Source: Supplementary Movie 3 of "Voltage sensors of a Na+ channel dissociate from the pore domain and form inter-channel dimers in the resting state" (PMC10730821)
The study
The authors put NavAb, a sodium channel from the bacterium Arcobacter butzleri, into a DMPC lipid bilayer and film single molecules by high-speed atomic force microscopy (HS-AFM). The channel has four identical subunits, each with a pore domain part and a voltage sensor domain. They compare constructs with different voltage dependence, with no membrane voltage applied.

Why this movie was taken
It shows the wild type, which is fully activated at 0 mV. The C-terminal cytoplasmic domain is removed and a His-tag holds the channel on Ni-coated mica, so the tip scans the extracellular face. Nothing is fluorescent: the image is surface topography in false colour, and brighter should mean higher (colour scale not stated). Single panel; printed clock from 0.0 to 40.1 s, about 0.1 s per frame; scale bar 2 nm. The authors filtered noise and corrected drift for analysis.

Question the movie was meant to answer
How are the parts of the wild-type channel arranged at its extracellular surface, and how do they move over time?

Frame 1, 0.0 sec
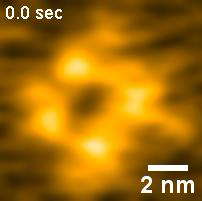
NavAb builds one sodium pathway from four identical subunits. Their pore domains enclose the selectivity filter and intracellular gate, while a voltage sensor domain from each subunit sits at the periphery, in crystal structures packed against the neighbouring subunit's pore domain. Depolarisation moves the charged S4 helix outward, and the S4-S5 linker passes that motion to the gate. At 0 mV the wild-type sensors should already be activated, so the experiment asks where they sit and how freely they move without any change in voltage.

The channel is an intact tetramer with its extracellular face to the tip. Four high peaks, about 3 nm apart along the sides and just over 4 nm across the diagonals, surround a central depression, as expected for the raised outer pore loops around the vestibule. The depression does not show whether the gate is open; the gate lies on the far side, and sustained depolarisation can also inactivate NavAb.

Lower, patchier protrusions extend beyond this ring, the clearest as an arm about 3 nm outward from one pore peak. These are probably voltage sensors, but they are uneven, and one frame cannot separate real mobility from scan noise. The lower surroundings are mostly DMPC bilayer.

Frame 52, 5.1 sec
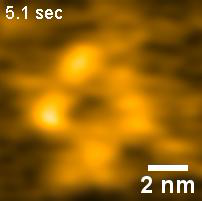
The channel stays an unbroken tetramer over these five seconds: four pore-domain peaks keep surrounding the vestibule, while their relative heights rise and fall without a trend. At 5.1 s two neighbouring peaks are low, but one of them stood high a second earlier, so this is not a subunit lost or a gating step. Flexible outer loops could contribute, as could varying tip contact.

The peripheral protrusions now look more like voltage sensors. They lie about 3.4–4.2 nm from the pore axis, each offset 20–35° clockwise from a pore peak, giving a pinwheel. Two of the four sites stand above the bilayer in every frame and the other two in about 85% and 70%, while the mirror positions on the counterclockwise side stay low. Random scan noise should not build that handed, fourfold pattern, so the sensors probably stay docked beside the pore. What S4 does inside them is not resolved: single-molecule FRET on N49K NavAb in liposomes saw S4 switch spontaneously among three states at 0 mV [PMC9986516], but such a shift need not alter the outline the tip feels. Because NavAb is domain-swapped, proximity alone does not show which subunit owns which sensor.

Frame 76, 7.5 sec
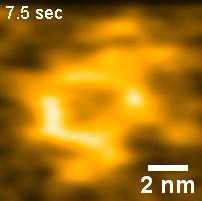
The pore domain holds its fourfold frame while the height at each subunit keeps fluctuating reversibly. The two peaks that were low at 5.1 s recover within half a second, and one of them is already the tallest of the four by 5.3 s. That argues against lasting damage or a subunit-by-subunit gating step, and fits outer loops that flex on a rigid core, with some tip noise.

At 7.5 s nearly the whole channel reads higher: the peaks merge into ridges and the vestibule looks shallower. Because pore, rim and periphery rise together, the channel probably bobbed on its flexible His-tag tether, or tip contact changed. A shallower vestibule in one image is not evidence that the gate closed.

The peripheral protrusions, probably voltage sensors, remain beside the pore but differ in how reliably they register. The one beyond the pore peak farthest from the scale bar shows in nearly every frame, as does the opposite one, while the other two read at or near bilayer level in a third or more of frames, never for longer than 0.4 s. At 7.5 s the first looks broad and partly fused with the rim, so its position there is unreliable. None visibly drifts away into the bilayer, consistent with sensors held near a docked position.

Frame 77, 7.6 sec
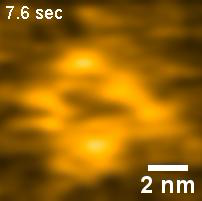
The channel drops back from its raised appearance within one 0.1 s frame. The ridges along the rim break into separate peaks, and the vestibule again reads as a clear, though skewed, depression. Such quick reversal fits a brief bob on the tether or a change in tip contact, and gives no sign of a gating step.

The broad shelf that joined the rim to the periphery at 7.5 s has sunk almost to bilayer level, so it should not be counted as a sensor position. A sensor swinging away would probably have left a peak elsewhere, and no matching one appears farther out in the bilayer.

The pore outline is less square here, with two compact peaks on opposite sides, a split one and an elongated ridge running outward. Because the tip reads the channel line by line, slight tilt or movement during the scan could skew it. The outer end of the ridge, nearly 3 nm from the vestibule, may include a voltage sensor, but this frame cannot separate it from the pore domain.

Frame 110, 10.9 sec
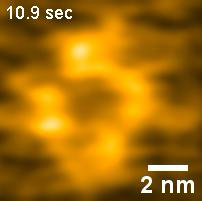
The pore domain recovers its square tetrameric shape and holds it for most of this interval, so the skew at 7.6 s was not a lasting rearrangement. By 8.2 s four peaks surround the vestibule again, and at 10.4 s they form an almost continuous ring with diagonals just over 4 nm, as at the start.

Around this ring, lower shoulders recur about 3–4 nm from the axis, each offset clockwise from a pore peak. Three are distinct, while the fourth mostly merges with the rim. This strengthens the pinwheel reading of docked, wobbling voltage sensors, and the ridge seen at 7.6 s probably included one, since its outer end lay near a recurring position.

At 10.9 s the rim loosens: one peak sits roughly half a nanometre farther out, two are split, and a low gap interrupts the ring. Flexing outer loops, a nearby sensor or scan distortion could explain this; one frame does not show the subunits separating or the gate moving.

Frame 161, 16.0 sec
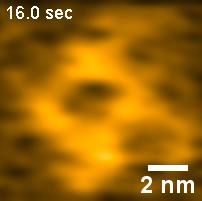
The four pore domains stay together, and the gap in the rim at 10.9 s proves reversible: by 11.8 s the ring has closed, and at 12.6 s the same stretch lies within a tall ridge joining three subunits. The rim breaks into four separate peaks at 15.2 s, then is nearly continuous again at 16.0 s. Subunits parting would not reseal so readily; flexing outer loops and changing tip contact explain this better. The vestibule narrows and reopens along with the rim, so its width says nothing reliable about the gate.

A shoulder beyond the pore peak nearest the scale bar stands above the bilayer in every frame, again clockwise of that peak and about 3.4 nm from the axis, which supports a docked voltage sensor. The other three sites are fainter, but each still registers in 80–95% of frames and never stays away for more than 0.2 s, so they look docked too. At 16.0 s a weak arc extends from the neighbouring subunit to about 5 nm. It could be a brief sensor excursion, but a single faint frame could equally be bilayer or scan noise.

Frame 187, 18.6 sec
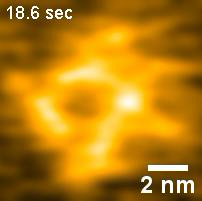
The channel now gives its clearest view yet of the voltage sensors, probably docked around the pore. At 18.6 s four outer protrusions are visible at once, roughly a quarter turn apart and about 3.3–4.3 nm from the axis, each about 25° clockwise of a pore peak. One sharp image cannot prove the arrangement, but the sites do not depend on it: between 16.1 and 18.6 s three of them stand above the bilayer in more than 90% of frames and the fourth in about three-quarters, none missing for longer than 0.2 s. They vary in height rather than leaving, as sensors held at a preferred site would. A faint extra spoke does not fit the fourfold pattern, so some peripheral relief is still noise or bilayer.

The sensor site behind the 5 nm arc at 16.0 s is back near 4 nm, so there was no lasting undocking.

The four pore domains stay together as their heights fluctuate. The channel reads higher overall at 18.6 s, probably from a tether bob or changed tip contact, which may have sharpened the sensors; it does not indicate gating.

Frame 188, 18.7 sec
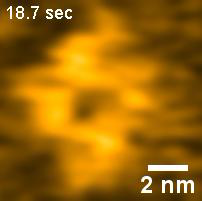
The channel settles back to a lower height within 0.1 s and its four pore domains stay together, so the raised reading at 18.6 s was again brief, probably a tether bob or changed tip contact. The pore peak that was tallest falls furthest, but it still completes a square with diagonals of 4.0–4.3 nm, so this is not a subunit lost or a gating step.

Three probable voltage sensors remain about 3.5–4.3 nm from the axis, each still nearly 30° clockwise of its pore peak, though fainter. That the pinwheel outlasts the drop suggests it was not produced by the raised state. The fourth, beside the peak that fell most, reads at bilayer level. That sensor may have dipped or moved too fast to register, but a slight tilt lowering that side would look the same.

The extra spoke I attributed to noise or bilayer returns as a shoulder near its old place, counterclockwise of that same peak, so pure noise is less likely, though its identity remains unclear.

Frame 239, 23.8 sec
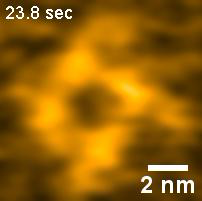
The fourth probable voltage sensor, which read near bilayer level at 18.7 s, is back one frame later, at 18.8 s, so it had not been lost or undocked. It then registers in almost every frame, and at 23.8 s it forms an arm about 4.0 nm from the axis. The site that drops out instead is the one across the pore from it, which fades from 22.2 to 22.8 s and returns at 22.9 s; a dipping sensor or slight tilt could do this. At 23.8 s all four sites show some relief, two of them faint, about 3.4–4.2 nm out and 20–35° clockwise of their pore peaks. Such returns to fixed sites fit sensors held near the pore. The extra counterclockwise shoulder persists only as low relief outside the fourfold pattern, so I would not count it as a sensor site.

The four pore domains stay joined while the tallest subunit changes. The vestibule partly fills at 20.4 s, opens by 21.2 s, looks shallow again as one peak towers at 23.0 s, then reopens. Flexing outer loops, tilt or tip contact could all do this; none of it reports the intracellular gate. The present diagonals, about 4.2 and 4.6 nm, are only marginally wider than before and do not show the pore expanding.

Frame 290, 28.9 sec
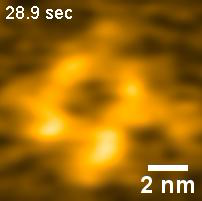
The probable voltage sensors keep returning to the pore's edge, with no progressive departure into the bilayer. At 28.9 s all four sites again show relief, about 3.2–4.6 nm from the axis and 25–40° clockwise of their pore peaks. The site beyond the pore peak farthest from the scale bar appears as an arm or knob in most of this interval, while the next one clockwise changes between a faint streak, a broad arm and the present knob at 4.6 nm. That knob is slightly farther out than at 23.8 s, which fits a sensor wobbling on its linker, though bilayer or scan noise could shift it as much.

The four pore domains stay together. The subunit nearest the scale bar looks cut off from the ring at 25.5 s but has rejoined it by 26.4 s, when a neighbouring subunit reads low; that one recovers by 27.2 s. Such brief, unsynchronised changes fit flexing outer loops or line-scan errors. The diagonals remain about 4.3 nm, so the slight widening at 23.8 s did not persist.

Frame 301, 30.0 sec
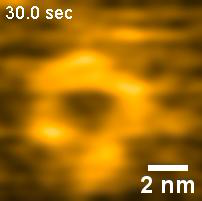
The channel loses its readable relief and regains it within half a second, almost certainly without coming apart. The ring is intact at 29.1 s, breaks into streaks along the scan lines at 29.3 s, and at 29.4 s leaves one compact peak amid patchy relief. It is recognisable again at 29.6 s and clear by 29.8 s, in the same place and nearly the same orientation. Four separated subunits would hardly reassemble that fast. More likely the whole tethered channel jittered faster than the tip could track, or the tip briefly lost stable contact; sensor positions from those frames should be ignored.

By 30.0 s the pore domain is still skewed: two subunits merge into a broad ridge, and the diagonals read about 4.5 and 4.8 nm. That probably reflects residual scan distortion, not pore expansion. The probable voltage sensor beside the subunit nearest the scale bar is back about 3.3 nm from the axis, and a faint one lies near 4.2 nm, so the disturbance did not undock these two. The other two sites are unclear: one merges with the ridge, the other is only a streak.

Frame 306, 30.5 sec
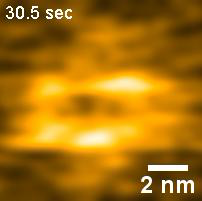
The channel is still restless on its tether, so the recovery I described at 30.0 s was only a brief, partial one. Its rim rises at 30.1 s, drops and loses continuity at 30.2 s, and breaks into more than four small peaks at 30.3 s. By 30.5 s the channel reads as two ridges along the scan lines, only about 2.5 nm apart, with a squat vestibule between them and an abrupt edge on the side nearest the scale bar.

The pore domain probably did not collapse. A packed tetramer is unlikely to flatten this much within 0.1 s, and foreshortening by tilt alone would need a steep angle that the bilayer should resist. More likely the channel moved during the line-by-line scan, or the tip's contact changed. The vestibule stays within about 0.6 nm of its place throughout, so the tetramer probably remains intact.

The outer ends of the ridges cannot be assigned to voltage sensors, and the squeezed vestibule says nothing about the gate.

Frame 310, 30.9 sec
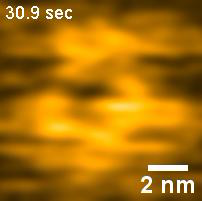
The channel stays restless on its tether, but it probably still holds together as a tetramer. The two-ridge shape at 30.5 s gives way to a broad, raised plateau within 0.1 s, and by 30.7 s an uneven ring encloses an open vestibule again. A pore domain that had truly collapsed would be unlikely to rebuild so quickly, which supports reading the flattening as motion during the scan or changed tip contact.

The recovery does not last. At 30.8 s most of the ring reads low while two stretched ridges stand up on the side nearest the scale bar. By 30.9 s low bands along the scan lines cut the relief into patches, so the four subunits can no longer be told apart. Tilting, lateral jitter or unstable tip contact could each produce this.

The longer ridge at 30.8 s and the detached patch at 30.9 s both reach about 3.5 nm from the vestibule, a sensor-like distance, but without a clear pore ring neither can be called a displaced voltage sensor. Gate state remains unreadable.

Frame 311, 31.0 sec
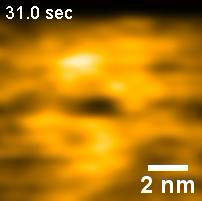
The channel regains some continuity around a central depression, so it is probably still one tetramer, but it has not settled. The patches cut apart at 30.9 s partly rejoin into a raised mass on the side away from the scale bar and a curved ridge on the side nearer it. The tallest relief switches to the far side within 0.1 s, which fits a tethered channel rocking, or changing tip contact, better than one subunit extending.

The depression, probably the vestibule, sits about 0.8 nm from its previous place. The unscanned strip at the frame edge is about as wide, so much of that shift probably comes from drift correction, not the channel travelling through DMPC.

The four pore domains still cannot be separated. A shallow pit within the nearer ridge is more likely scan distortion than a second opening. The ridge's outer end lies about 3 nm from the depression, but without a clear pore square it cannot be assigned to a voltage sensor, and the gate remains unreadable.

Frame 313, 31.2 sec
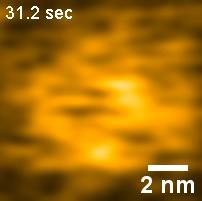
The channel briefly shows itself still to be one tetramer, then loses relief again. At 31.1 s a raised, uneven rim surrounds an open vestibule, and the small pit in the nearer ridge at 31.0 s has gone, which supports scan distortion over a second opening. By 31.2 s the side away from the scale bar has sunk almost to bilayer level, and the vestibule reads as shallow slits along the scan lines. A tethered channel tilting or jittering, or changing tip contact, explains this within 0.1 s better than pore closure.

Not everything is scrambled. A compact knob on the scale-bar side of the vestibule holds its place from 31.1 to 31.2 s, and a neighbouring peak moves less than half a nanometre, so the tetramer is probably not travelling through DMPC. The knob, about 2.4–2.7 nm from the vestibule, falls between usual pore-peak and sensor distances, so I would not assign it.

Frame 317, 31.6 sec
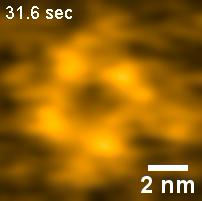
The channel comes out of its restless spell still a tetramer, and the change is abrupt. Its relief is banded and patchy at 31.3 and 31.4 s and streaked at 31.5 s, yet by 31.6 s four separate pore-domain peaks surround an open vestibule. The diagonals are about 4.2–4.4 nm, close to their earlier values. A dissociated or unfolded channel would be unlikely to reassemble this way in 0.1 s. Over the 1.5 s of disorder since 30.1 s, scan lines that crossed the channel read raised and streaked, while bilayer scanned before and after it barely changed. That points to the channel moving on its tether, or the tip losing track as it passed over it, rather than imaging failing everywhere. The open vestibule still does not report the gate.

The knob I left unassigned at 31.2 s was probably the pore peak nearest the scale bar, since that peak now lies within half a nanometre of it.

Two weak shoulders, probably voltage sensors, lie 3.0–3.3 nm from the axis and 20–30° clockwise of their pore peaks, so the pinwheel is partly back. A third sensor may form the outer end of the elongated pore peak. A faint patch 4.6 nm out and the fourth site remain uncertain.

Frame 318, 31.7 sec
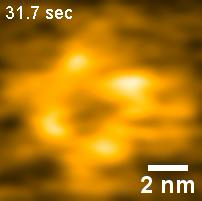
The channel holds its recovered tetramer and briefly reads higher, with the tallest relief at the subunit whose pore peak was elongated at 31.6 s. The pore peaks, periphery and vestibule floor all gain height within 0.1 s, which again fits a bob on the tether or firmer tip contact. The vestibule is therefore shallower without implying gate closure. The diagonals stay near 4.4 nm; two neighbouring peaks shift by 0.4–0.5 nm and the other two by less than 0.2 nm, which could be loop flexing or residual scan distortion.

The probable voltage sensors regain their pinwheel: all four sites show relief, about 3.2–4.6 nm from the axis and 20–45° clockwise of their pore peaks. The patch left uncertain at 31.6 s lies within a broad arm beyond the tallest subunit, so it is more likely sensor-related. That arm is split and streaked along the scan lines, so its reach is unreliable. The disordered spell evidently did not leave the sensors undocked.

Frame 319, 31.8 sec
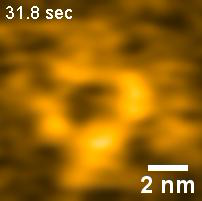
The channel drops back within 0.1 s while staying a tetramer, so the raised reading at 31.7 s was another brief bob on the tether or change in tip contact. The vestibule deepens again as the rim and periphery sink, which says nothing about the gate. The pore peak farthest from the scale bar falls most, to a low ridge, while the opposite one is now the tallest. That pattern suggests slight tilt, though flexing outer loops could add to it. The diagonals, roughly 3.9 and 4.3 nm, do not establish that the pore contracted.

The probable voltage sensors keep the pinwheel as the channel lowers. An arm beyond the tallest subunit reaches about 3.7 nm, some 30° clockwise of its pore peak. The broad, streaked arm of 31.7 s has shrunk to a patch near 4.5 nm, set apart by a lower gap; it could be a sensor wobbling outward or bilayer relief. The other two sites show only weak shoulders.

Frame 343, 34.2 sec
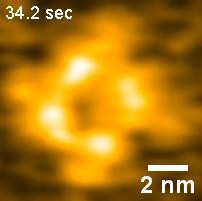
The channel settles into one of its clearest pinwheels so far: an unbroken pore-domain tetramer with four probable voltage sensors docked around it. From 33.6 s the whole channel reads higher and stays so in every frame up to 34.2 s, unlike the single-frame jumps seen before. All four pore peaks rise together while the mean bilayer level hardly changes. The tetramer may be standing prouder on its tether, but a change in tip contact or sharpness could raise all four subunits alike, so this is no sign of gating.

At 34.2 s the sensors lie about 3.3–4.1 nm from the axis, each some 20–35° clockwise of a pore peak. Three sites already show relief at 33.0 s and weaken at 33.4 s; once the channel rises, all four register in every frame, at unchanged positions. Height or tip contact therefore affects how well they register, not where they sit. The patch set apart at 31.8 s now lies within an arm joined to the rim, making a sensor more likely than bilayer relief.

The pore peak farthest from the scale bar recovers by 32.2 s, dips at 33.4 s and is among the tallest at 34.2 s, which fits rocking or loop flexing. The diagonals remain near 3.9–4.1 nm. The vestibule becomes shallow and off-centre, but gives no evidence of gate closure.

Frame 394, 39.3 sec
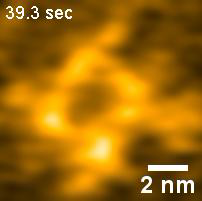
The channel stays raised for most of this interval, so the rise that began at 33.6 s lasts about five seconds: it peaks between 36 and 38.8 s and subsides from 39.0 s. All four pore peaks take part. The bilayer around them also looks rougher than before, so changed tip contact or sharpness probably contributes, and real lifting on the tether cannot be separated from it.

Throughout, the voltage sensors, probably all four, stay docked around the pore-domain ring. All four sites register together in about 95% of frames, against roughly two-thirds before the disturbance at 29.3 s, which suggests that many earlier absences were failures to detect a sensor, not sensors leaving. The relief streaks along the scan lines at 35.3, 35.9 and 36.2 s, but ring and pinwheel return within 0.1–0.2 s each time, again favouring jitter or unstable tip contact over dissociation.

At 39.3 s, with the channel lower again, all four sensor sites remain visible, about 3.5–4.1 nm from the axis and 15–35° clockwise of their pore peaks. Three are distinct; the fourth is a broad arm reaching about 5 nm, perhaps a sensor blurred with bilayer relief.

The vestibule looks shallow at 37.6 s and wide open at 39.3 s, but the diagonals, now about 4.3 nm, remain within their earlier range, so neither pore expansion nor gating is shown.

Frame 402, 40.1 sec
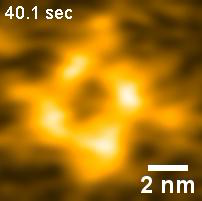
The channel ends the movie as an unbroken pore-domain tetramer with four probable voltage sensors docked around it, matching the pinwheel seen through the recording. At 40.1 s the sensors lie about 3.3–4.2 nm from the axis, each 20–30° clockwise of a pore peak. The one that formed a 5 nm arm at 39.3 s still varies between an outward arm and a shorter one, then reads as a compact knob near 4 nm. The sensor beside the pore peak nearest the scale bar merges with the rim after showing as a separate knob. Both changes fit wobbling around a docked site, though scan noise contributes.

The rim loosens at 39.7 s and recloses by 39.8 s, while the tallest pore peak keeps changing. The diagonals, about 3.9 and 4.0 nm, have not changed lastingly, and the narrower vestibule does not report the gate.

Over 40 s at 0 mV, then, this molecule shows no lasting sensor undocking: averaged over four-second stretches the pinwheel keeps the same orientation to within about a degree. Whether docking reflects the activated state needs the other constructs.

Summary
NavAb's four subunits build one sodium pore, and each adds a peripheral voltage sensor whose S4 helix acts on the gate through the S4-S5 linker. In wild type at 0 mV the sensors should already be activated. Four pore-domain peaks, with diagonals averaging 4.1 nm, surrounded the outer vestibule throughout. Beyond them, four arms, probably the sensors, kept fixed sites 3.4–4.2 nm from the axis, each 25–35° clockwise of a pore peak. Before 29.3 s all four registered together in about 65% of frames and at least three in 96%; single sites faded for 0.7 s at most (22.2–22.8 s) and came back.

Relief broke up at 29.3–29.5 s and was badly disturbed from 30.1 to 31.5 s, mainly on scan lines crossing the channel. The same tetramer reappeared at 31.6 s, so motion on the tether or unstable tracking is likelier than dissociation. From 33.6 to about 38.9 s the whole channel read higher, and all four sensors then registered in about 95% of frames. The rise could be tether lifting or changed tip contact. No sensor undocked lastingly over 40 s, and the intracellular gate was never visible.

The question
Largely answered for arrangement: a fourfold pore ring with four probable sensors beside it in a pinwheel. The handedness is not noise, since each site stands higher than its mirror position in at least 97% of ordered frames. Assigning the arms to sensors still rests on this symmetry and on crystal structures, since nothing is labelled. The motion is less clear. Heights at pore peaks and sensor sites are almost uncorrelated from one 0.1 s frame to the next, so real movement is either faster than a frame or hidden in scan noise. The paper's other movies help: the N49K channel also keeps arms beside its pore for 60 s, whereas the E32Q/N49K channel keeps a ring of the same size (diagonals 3.9–4.1 nm) but shows no clear pinwheel, with most outlying relief 5 nm or more from the axis. That fits sensors leaving the pore in that construct, but one molecule of each cannot establish the link to voltage.

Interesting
1. The sensor sites look unequal. The one beside the subunit nearest the scale bar sits closest to the axis (3.4 nm), often merges with the rim and never disappears, while its counterclockwise neighbour lies farthest out (4.2 nm) and reaches 5 nm at 39.3 s. Its clockwise neighbour is the faintest, seen in 75% of frames before 29.3 s. Sensors may differ, or a steady tilt may favour one side. Low confidence; rotating the scan direction and comparing many molecules would test it.

2. Pore-peak heights vary mostly independently, with weak positive correlation (0.2–0.3 before 29 s), and one subunit is tallest in 45% of ordered frames. A putative inactivated NavAb structure has twofold symmetry [PMC9754703], but any link is a guess. Low confidence. Loop-stiffening crosslinks and inactivation-altering mutants, compared with repeated line scans, could separate loop flexing from tip noise.

3. The tetramer keeps its orientation to within about a degree in four-second averages, even after the disturbance. The strip left by drift correction at 31.0 s runs parallel to the frame edge, so the correction there was a shift without rotation. Several His-tags may prevent free rotation, which could also restrain the sensors. Moderate confidence in the restraint, low for its effect. Channels with fewer tags would test both.

